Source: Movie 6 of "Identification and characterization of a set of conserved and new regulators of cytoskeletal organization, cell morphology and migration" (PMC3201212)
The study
The authors start from genes picked in a Drosophila cell-shape RNAi screen, knock down their human counterparts with pools of four siRNAs, and test what each does to cell shape, the cytoskeleton and migration. The main cell line is PC3, a human prostate carcinoma line that grows as single cells without strong cell-cell adhesions.

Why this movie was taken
It is one of a set of scratch-wound movies, one per selected gene plus a non-targeting siRNA control. Here the PC3 cells were transfected with siRNAs against LIMD1, which encodes a LIM-domain protein. After 72 h in a 96-well plate, the monolayer was scratched with a micropipette tip, washed twice and filmed. Single panel, phase contrast, 10x objective, no fluorescent marker; the empty gap runs vertically between two sheets of cells. One image every 30 min for 16 h (32 frames). No clock or scale bar is printed in the first and last frames.

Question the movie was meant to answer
How do cells treated with LIMD1 siRNA behave at the edges of a scratch wound, in shape, contact with neighbours and movement, and what happens to the gap over time?

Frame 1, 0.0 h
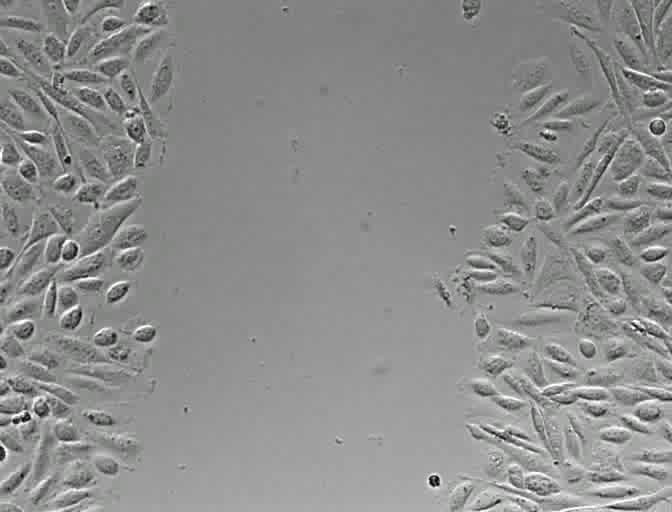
PC3 prostate carcinoma cells are facing a fresh wound, an open gap about half the field wide that the scratch has cleared of neighbours. A cell at such an edge normally closes the space by polymerising actin into a flat lamella on its free side, gripping the substrate through integrin adhesions and pulling its body forward with myosin. PC3 cells lack strong cell-cell junctions, so they tend to advance as loosely associated individuals rather than as a tethered sheet.

The experiment asks what changes when LIMD1 is depleted. In other cells this Ajuba-family LIM protein is linked to adhesion sites, cytoskeletal tension and Hippo signalling through LATS kinases, so its loss could affect spreading, traction or contact. Phase contrast cannot show how complete the knockdown is.

At this point the cells are crowded but individually outlined, ranging from long spindles to broad, flat cells. Some are compact and bright-rimmed, and so probably weakly spread, dividing or damaged. The right margin is ragged, with clumped remains probably torn off by the tip. Several cells at the left margin already have thin, faint skirts reaching into the gap, perhaps early lamellae or areas spread before wounding. One frame cannot show movement.

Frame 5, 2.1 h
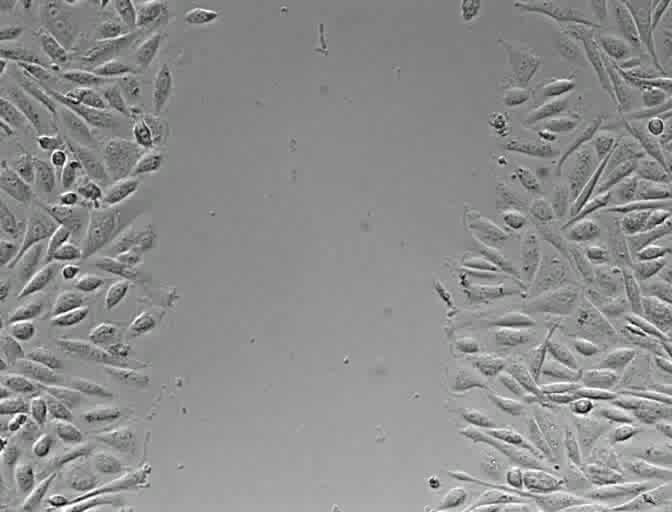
The edge cells are polarising into the wound, and spreading is running ahead of migration. On both sides, thin lamellae reach further over bare substrate while most cell bodies move only slightly, so the gap narrows a little and unevenly. This favours reading at least some of the first faint skirts as active protrusions. On the right margin, one compact cell has flattened into a fan, and neighbours have extended broad sheets ahead of their bodies. Near the bottom of the left margin, an elongated cell now ends in a ruffled front. Actin assembly and new adhesions probably drive this, with body traction lagging.

The cells act individually: protrusions differ between neighbours, and a lone spindle cell has entered the gap from the upper edge of the field. A cell behind the right margin rounds up by 1.5 h, perhaps for mitosis.

LIMD1-siRNA cells can therefore still spread toward free space, and at about the normal pace: by 2.1 h they cover roughly 9% of the open area, against 8% in the study's control-siRNA movie. Those are single fields, but they give no sign of a defect in early spreading.

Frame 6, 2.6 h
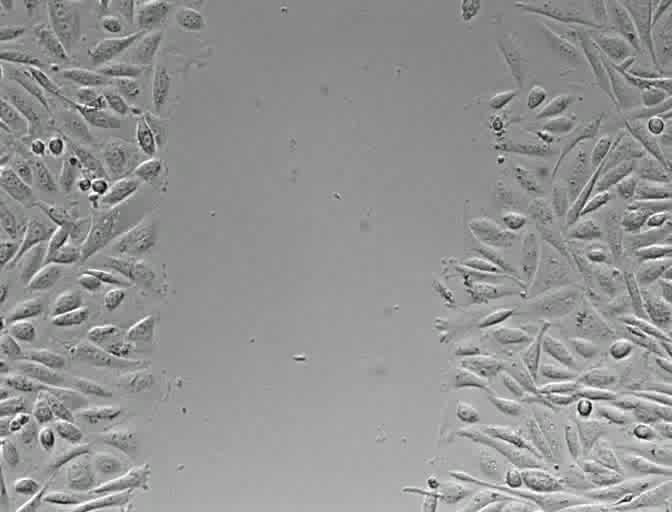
The edge cells are still in the probing phase: they rebuild their fronts faster than they move their bodies, so the gap hardly narrows. Midway down the right margin, a broad lamella now ends in a lobed, ruffled tip, as expected if actin assembly is outrunning stable adhesion. Lower on that side, a thin process reaches into the gap, while across the wound a compact edge cell has opened into a triangular fan.

Shape change runs both ways. The lone spindle cell at the upper left has shortened and rounded and has moved slightly back toward its neighbours, so entering free space has not committed it to advancing.

Behind the right margin, a cell already partly compact has become a bright-rimmed sphere, and at least one flatter neighbour has also rounded. These cells are probably releasing adhesions for mitosis, but no division is visible there; detachment or death remains possible. Any link to LIMD1 loss needs the control.

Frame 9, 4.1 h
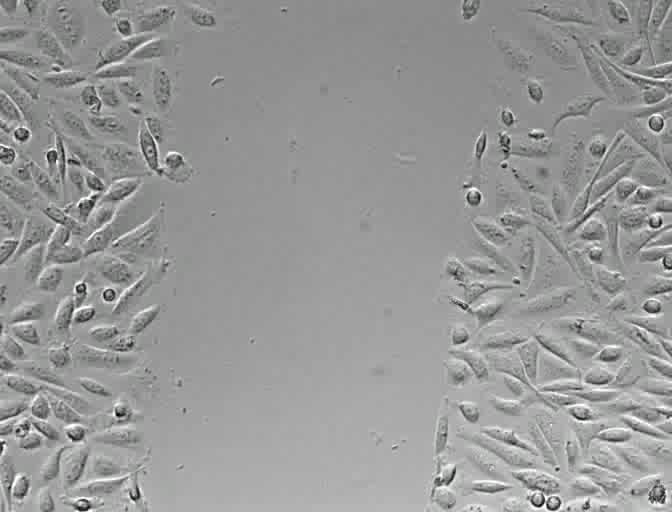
The edge cells are cycling through protrusion and retraction, so the gap still shows little net closure. The lobed lamella midway down the right margin pushed further into the wound by 3.1 h and held that ground at 3.6 h while its body slid forward behind it. By 4.1 h it had collapsed, leaving a compact body back near its neighbours. Traction had begun to work there, but the front adhesions probably failed to hold against myosin contraction. Lower on that side, a spindle cell now lies along the margin, so polarity need not point into free space. Opposite, an edge cell has carried its rounded body outward behind a fan-shaped lamella: forward movement without its neighbours following.

The bright sphere behind the right margin has flattened again as a single cell, with no division seen, so its rounding was reversible and death is unlikely. Near the bottom of the right sheet, a large round cell at 3.6 h is replaced by two touching round cells, consistent with mitosis. A nearby round cell has become dark and knobbly, perhaps blebbing and dying. LIMD1 knockdown evidently does not prevent protrusion. Control-siRNA edge cells also round up and rebuild their fronts over these hours, so the instability alone does not point to LIMD1 loss.

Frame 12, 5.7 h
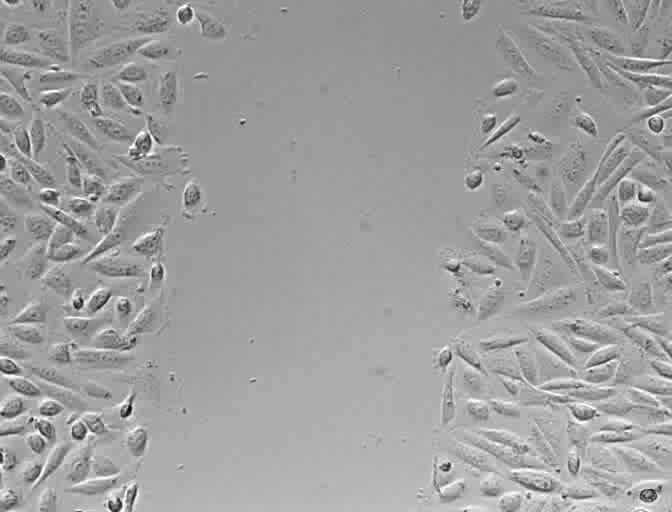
One edge cell breaks away from its neighbours, but the wound hardly narrows: individual PC3 cells change shape and place without a steady advance. On the left, the cell that had moved out behind a fan-shaped lamella loses contact with its spindle neighbour by 4.6 h. It then pulls in its fan, compacts, and drifts mostly along the wound, so freedom from neighbours has not given it stable forward polarity. A neighbour now spreads a broad lamella where it left. Just below, a compact cell, probably from the second row, reaches the margin.

The lone upper-left cell extends a wide lamella at 5.2 h and retracts it by 5.7 h, when a bright-rimmed round cell, either rounded up or newly settled, lies against its rear. Low on the right margin, the spindle stretches into a long process along the edge at 4.6 h, then shortens, perhaps guided by the scratch border.

The two touching round cells at lower right are no longer rounded, as expected if mitotic daughters respread. Protrusion remains active; lasting adhesion or persistent polarity may be limiting. The control-siRNA wound is now pulling slightly ahead, having filled about 21% of its open area against 16% here.

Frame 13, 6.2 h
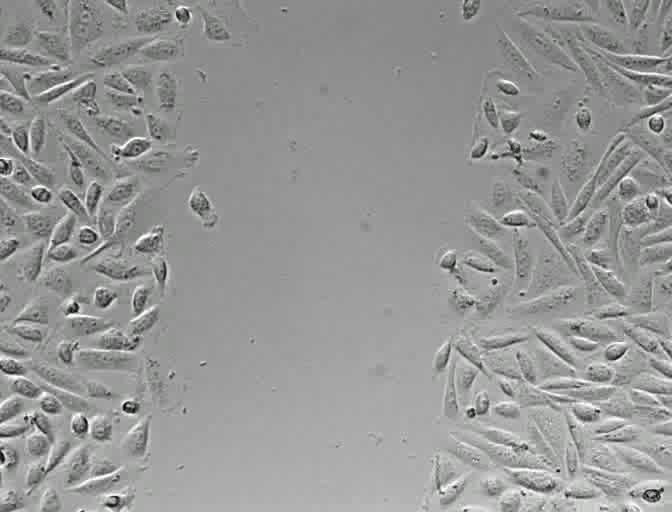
The margin is still being reshaped cell by cell, and the gap hardly narrows. The detached left cell has repolarised: its compact body is now elongated, with a small lobed protrusion pointing down and slightly into the wound, and it has shifted that way. Losing its fan was therefore a pause, probably while actin assembly rebuilt a front elsewhere.

Lower on the left margin, one edge cell withdraws its broad lamella and becomes a compact oval, while the cell above lengthens along the border. A rounded cell from behind moves up beside them and elongates, so cells behind the front supply the edge without pushing it outward. Farther down, a teardrop cell pulls in its process and rounds up, by contraction, early mitosis or injury.

On the upper right margin, a spindle shortens into a wedge, and a rounded cell below appears to move up along the edge. Motility persists; its direction is poorly sustained, though the role of LIMD1 loss still needs the control.

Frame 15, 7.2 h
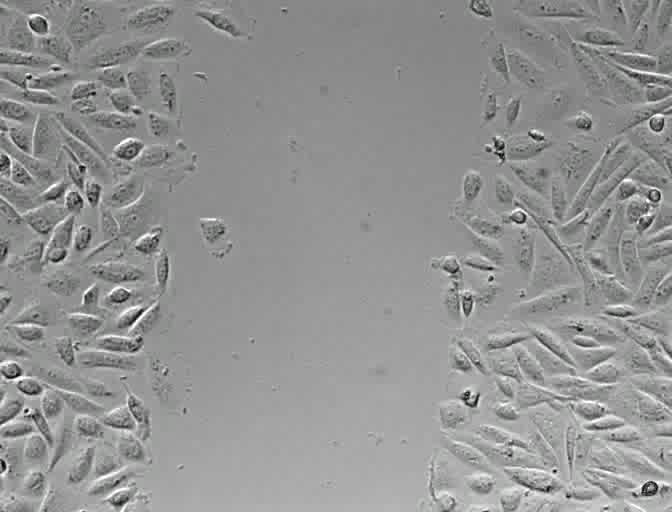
The cells are moving faster than the wound is closing, because much of their travel runs along the border. The detached left cell now holds its polarity for a full hour: its compact body follows a ruffled front down the wound and slightly inward, then flattens behind a wider lamella. Poorly sustained direction is therefore not true of every cell. On the upper right margin, an oval cell puts out a long downward lamella at 6.7 h, then its body slides along the edge into that space, so protrusion there gained enough grip to pull the cell.

The left teardrop cell that rounded up has respread by 6.7 h and is a single spindle by 7.2 h. This favours reversible contraction over mitosis or lethal injury. The lone upper-left cell lengthens with its tip toward the gap but barely advances. Behind the right margin, a spindle cell rounds up and stays round, perhaps entering mitosis.

Traction clearly works in some cells. Control-siRNA cells also wander singly, without a shared direction, yet by this time several have moved out into their gap. Too little movement overall may therefore limit closure here as much as poor direction does.

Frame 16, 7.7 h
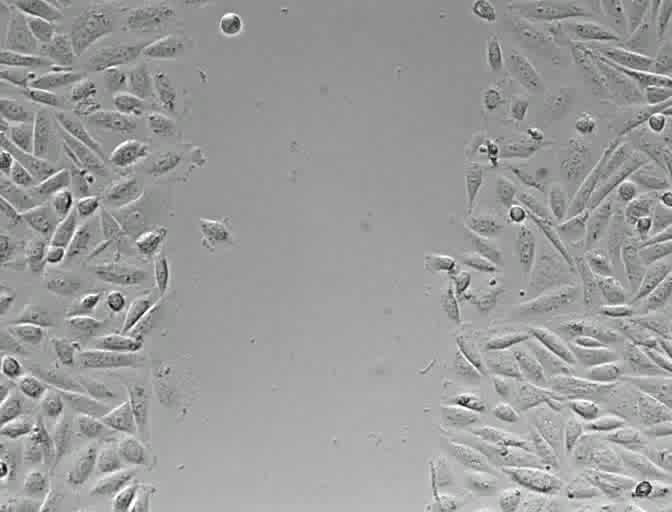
The cell in the best position to colonise the wound stops migrating: the lone upper-left cell, a spindle pointing into the gap at 7.2 h, is a smooth, bright-rimmed sphere within half an hour, at nearly the same spot. Such complete, smooth rounding suggests mitotic entry, when cells dismantle adhesions and stiffen their cortex, but detachment or reversible contraction remains possible until it divides or respreads.

The detached left cell loses the polarity it held for the previous hour. Its broad lower lamella shrinks to remnants and small protrusions appear on its gap-facing side, while its body hardly moves. Competing fronts probably now pull it in different directions.

On the upper right margin, the oval cell that slid downward stretches into a wedge with a long process along the edge, while a small cell above it rounds up. Low on the left, the former teardrop cell flattens further, supporting reversible contraction. The gap scarcely narrows.

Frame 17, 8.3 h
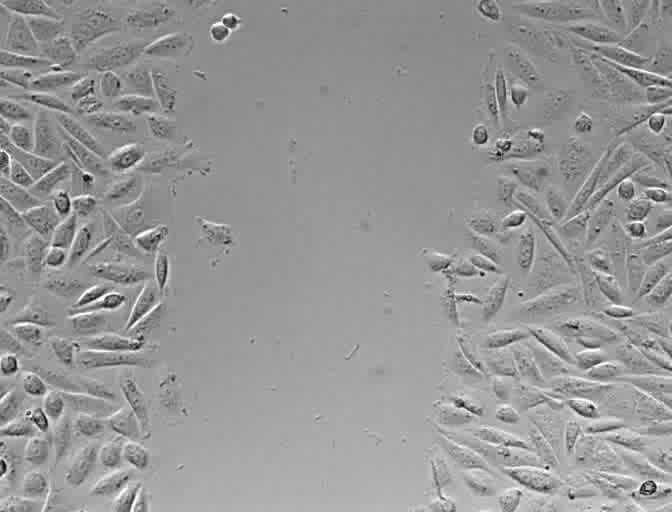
The lone upper-left cell was dividing. Its smooth sphere is now two touching, bright-rimmed round cells of similar, smaller size, so its rounding at 7.7 h was mitotic and it has completed chromosome segregation and at least most of cytokinesis within about half an hour. LIMD1 siRNA therefore does not prevent this cell from dividing. Both daughters are still round and have yet to rebuild the adhesions needed for traction, so division adds a cell to the gap without advancing the front.

Other rounding has a different outcome: within the left sheet a round cell becomes a tailed, teardrop-shaped single cell, and behind the right margin another loosens into an oval, both consistent with respreading.

On the upper right margin, the wedge has lost its long process; a round cell higher up is probably the same cell, recoiled. Two neighbours there are now parallel spindles along the edge. The detached left cell flattens but stays put. Remodelling continues with almost no gap closure.

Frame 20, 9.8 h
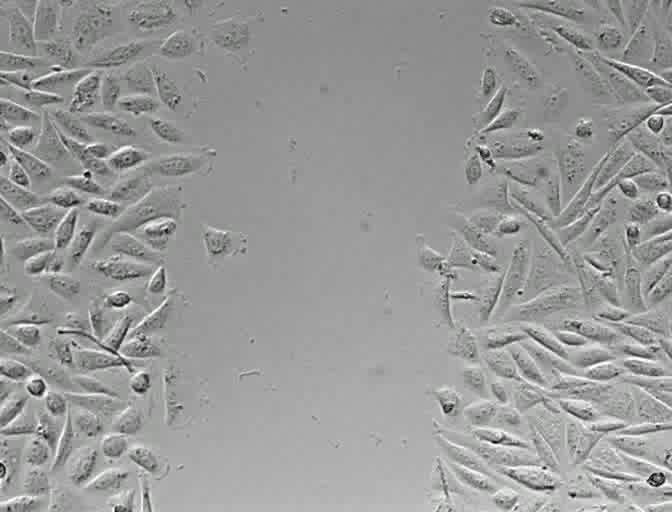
The new daughter cells at the upper left re-enter the spreading phase quickly. By 8.8 h the pair has a thin skirt around a still-compact body, and by 9.3 h both are flat with spiky edges, so adhesion and actin-driven spreading recover within an hour of division. By 9.8 h their boundary is unclear, and they hold ground in the gap without advancing.

The detached left cell swings its front from the lower side into the wound. The body barely follows, which supports competing fronts rather than lost protrusion. Higher on the left margin, a cell body now sits behind a formerly thin lamella, and a broad cell below has spread to the edge: local progress.

Elsewhere contraction offsets it. The parallel spindles on the upper right compact by 8.8 h and elongate again by 9.8 h, while a lower-left edge spindle rounds up, for mitosis or reversible contraction (the dark thread beside it is probably debris). Overall, the gap narrows only slightly, mostly from the left.

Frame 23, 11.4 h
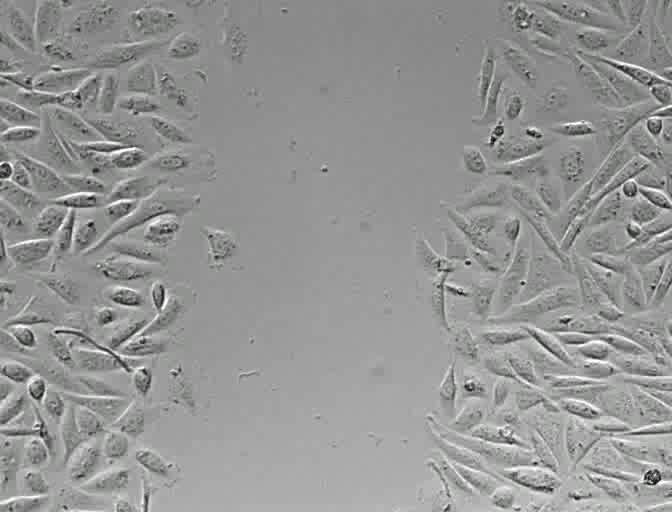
The edge cells still fail to turn polarity into sustained advance: a few gain ground on the left, but contraction and turning elsewhere keep the gap almost as wide. The clearest progress is a broad cell at the left margin, which stretches its lamella further into the wound while its rear narrows into a long tail, as expected when front adhesions hold and myosin pulls from behind. Lower down, a thin, flat cell that lay along the border shifts outward and separates slightly from its neighbours.

The detached left cell keeps a thin, faint wound-facing front until 10.8 h and loses it by 11.4 h, staying a compact fan, so competing fronts did not resolve into forward travel. At the upper left, the flat daughter territory narrows to a cell aligned along the wound; the second daughter cannot be followed.

The lower-left rounded cell is a single spindle at 10.3 h and compact again by 11.4 h, favouring reversible contraction over mitosis. On the lower right margin, a flat cell carrying a dark clump, probably debris, pulls back from the edge and ends up behind a spindle lying along it.

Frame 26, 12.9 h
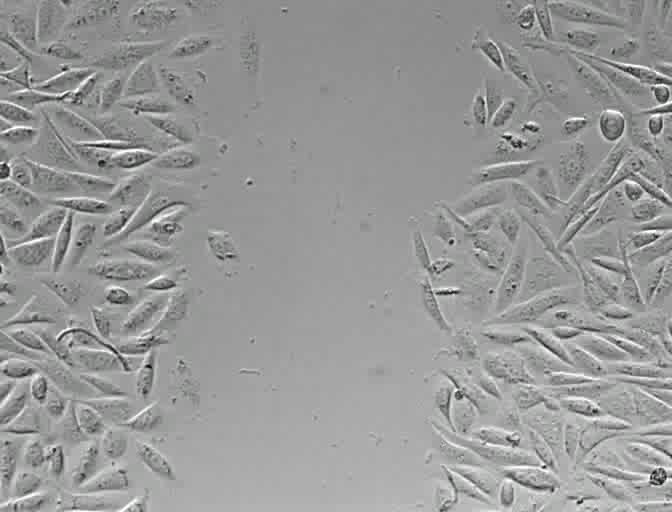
The edge cells are pulling in fronts they had recently gained, so the gap stays almost as wide. The broad left-margin cell that looked like the clearest progress loses part of its lamella while its tail shortens. This suggests the front adhesions did not hold as the rear released, so little of its stretch became travel. Just above, another edge cell loses its wide lamella and becomes a spindle, leaving faint remnants on the substrate.

Contraction also reverses: the lower-left compact cell elongates again, and a teardrop cell nearby rounds at 11.9 h, then respreads into a spindle pointing toward the gap. At the upper left, the remaining daughter shifts slightly inward while stretching along the wound, whereas the detached left cell hardly moves.

On the upper right margin, a small round cell elongates upward by 11.9 h and leaves its place, probably sliding along the edge. Behind it, a flat cell becomes a large smooth sphere between 12.4 and 12.9 h, probably entering mitosis.

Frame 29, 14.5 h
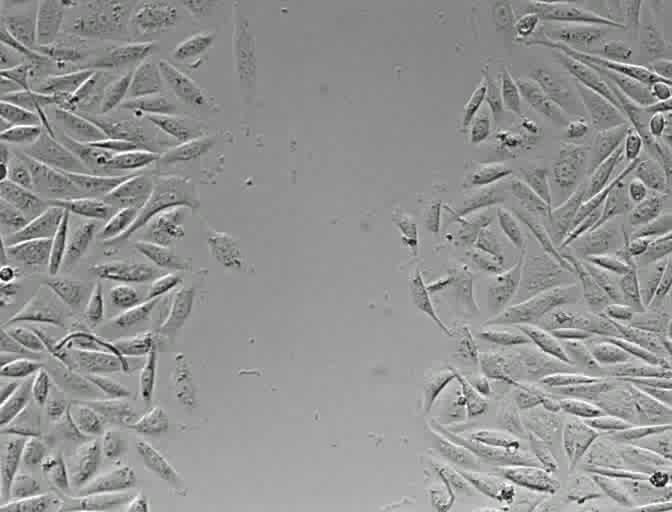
The large sphere behind the right margin was mitotic: by 13.4 h it is two touching round daughters, and by 13.9 h neither remains rounded there, so both have probably respread within half an hour. This division lies behind the margin and does not itself advance the front.

At the edge, a few cells gain ground separately. Midway down the right margin, a spindle compacts and shifts slightly into the wound, parting from the cell below, which widens at its front and keeps a long tail. The detached left cell also edges inward, a thin tail trailing behind it, as if its front finally grips. Higher on the left margin, a cell stretches into a pointed front with faint ruffles.

Elsewhere motion is still along the border: the upper-left daughter lengthens parallel to it, and upper-right edge cells shuffle up and down. Near the bottom of the right sheet, an oval cell turns dark and knobbly by 13.9 h, probably blebbing and dying. These separate gains add up: the cells cover about another 4% of the original gap, with both margins contributing, so closure is slow but has not stalled.

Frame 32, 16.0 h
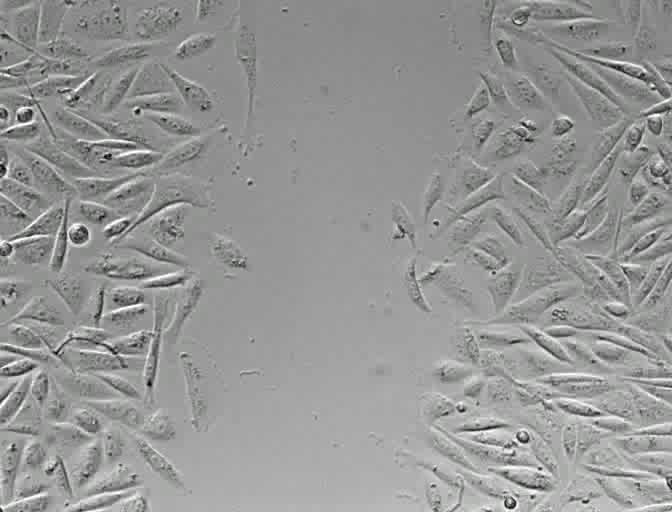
The edge cells reach the end of the 16 h still motile but uncoordinated, and about two-thirds of the original gap is still bare. On the right margin, the spindle that had kept a long tail recoils it by 15.0 h and ends as a compact crescent in nearly the same place; its rear adhesions let go, yet little travel follows. The cell ahead of it elongates but barely advances. Lower down, a cell arched over its neighbours at 15.0 h is replaced by compact cells by 15.5 h, probably after contraction broke its attachments.

On the left, the broad edge cell re-extends its lamella, and a lower flat cell adds a thin wound-facing lamella while its body lengthens along the border. The upper-left daughter draws out a long process parallel to the wound, and the detached cell stalls.

One cell within the left sheet becomes a sphere by 16.0 h, probably entering mitosis. Near the bottom of the right sheet, a dark, knobbly cell shrinks to a small round remnant, which supports death. Protrusion and division persist after LIMD1 siRNA. In the study's control-siRNA movie only about a third of the gap is left by now, so closure is slower here, though one field of each cannot show that LIMD1 loss is the cause.

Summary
PC3 cells close a wound individually: each must build an actin lamella, anchor it, pull its body forward and release its rear. After LIMD1 siRNA, the edge cells spread into the gap by 2.1 h, ahead of their bodies and about as fast as in the control-siRNA movie. From 2.6 h, fronts repeatedly extended and collapsed; a right-margin lamella grew until 3.1 h, held at 3.6 h and was lost by 4.1 h. One left cell broke free by 4.6 h, travelled along the wound from 6.2 to 7.2 h, then mostly stalled. Other cells slid along the border or turned parallel to it. Divisions continued: an upper-left cell rounded at 7.7 h, formed two daughters by 8.3 h and respread by 9.3 h, and another pair appeared at 13.4 h. Small, separate gains added up late, although tails recoiled without much travel. By 16.0 h the cells had covered about 35% of the original gap, against about 65% in the control.

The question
The movie answers it as a description. Edge cells make broad or ruffled lamellae, switch between spindle, fan and compact shapes, touch neighbours loosely and sometimes detach. They move, but often along the margin or with reversals, so closure is slow, uneven and incomplete. The control movie sharpens this. Both wounds lose 8–9% of their open area by 2.1 h; by 8.3 h the control has lost about 34% and this one 19%. Control cells also round up and switch shape, but many leave the sheet and cross the gap singly. Early spreading therefore looks intact, and later sustained movement looks weaker. It cannot be pinned on LIMD1: each condition is one field, the control scratch is oblique, knockdown is not shown, and the other knockdown movies checked range from about 17% to 60% closure, with ZRANB1 siRNA also near 36%. Weak cohesion is already normal: PC3 cells lack α-catenin and do not keep stable contacts on flat substrates [PMC3554680].

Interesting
1. Edge cells often align or travel along the border (upper right, 6.7–7.2 h; upper-left daughter, 14.5–16.0 h). Scratch-altered substrate or contact with neighbours could guide them. The alignment is clear; the cause is uncertain. Test: track orientation in control and knockdown cells, at scratches and at barrier-made gaps that leave the matrix intact.

2. Non-mitotic rounding reverses: the lower-left teardrop cell rounds by 6.2 h and is one spindle by 7.2 h. Adhesions may fail under myosin tension. Control cells also switch between compact, fan and spindle shapes, so this is probably ordinary PC3 behaviour rather than a LIMD1 effect. Test: image paxillin and myosin, add low-dose blebbistatin, and rescue with siRNA-resistant LIMD1.

3. These cells look restless but change less than control cells: over half an hour the sheet's texture stays more alike (correlation about 0.70, against 0.46 in the control), consistent with slower movement and remodelling. LIMD1 recruits LATS kinases to adherens junctions under strain [PMC12863670], but PC3 cells hardly build such junctions, so a role at substrate adhesions or in transcription is a more likely guess. Density or well differences could also explain it. Test: track cell speed and persistence in replicate wells, with matched density and single siRNAs.

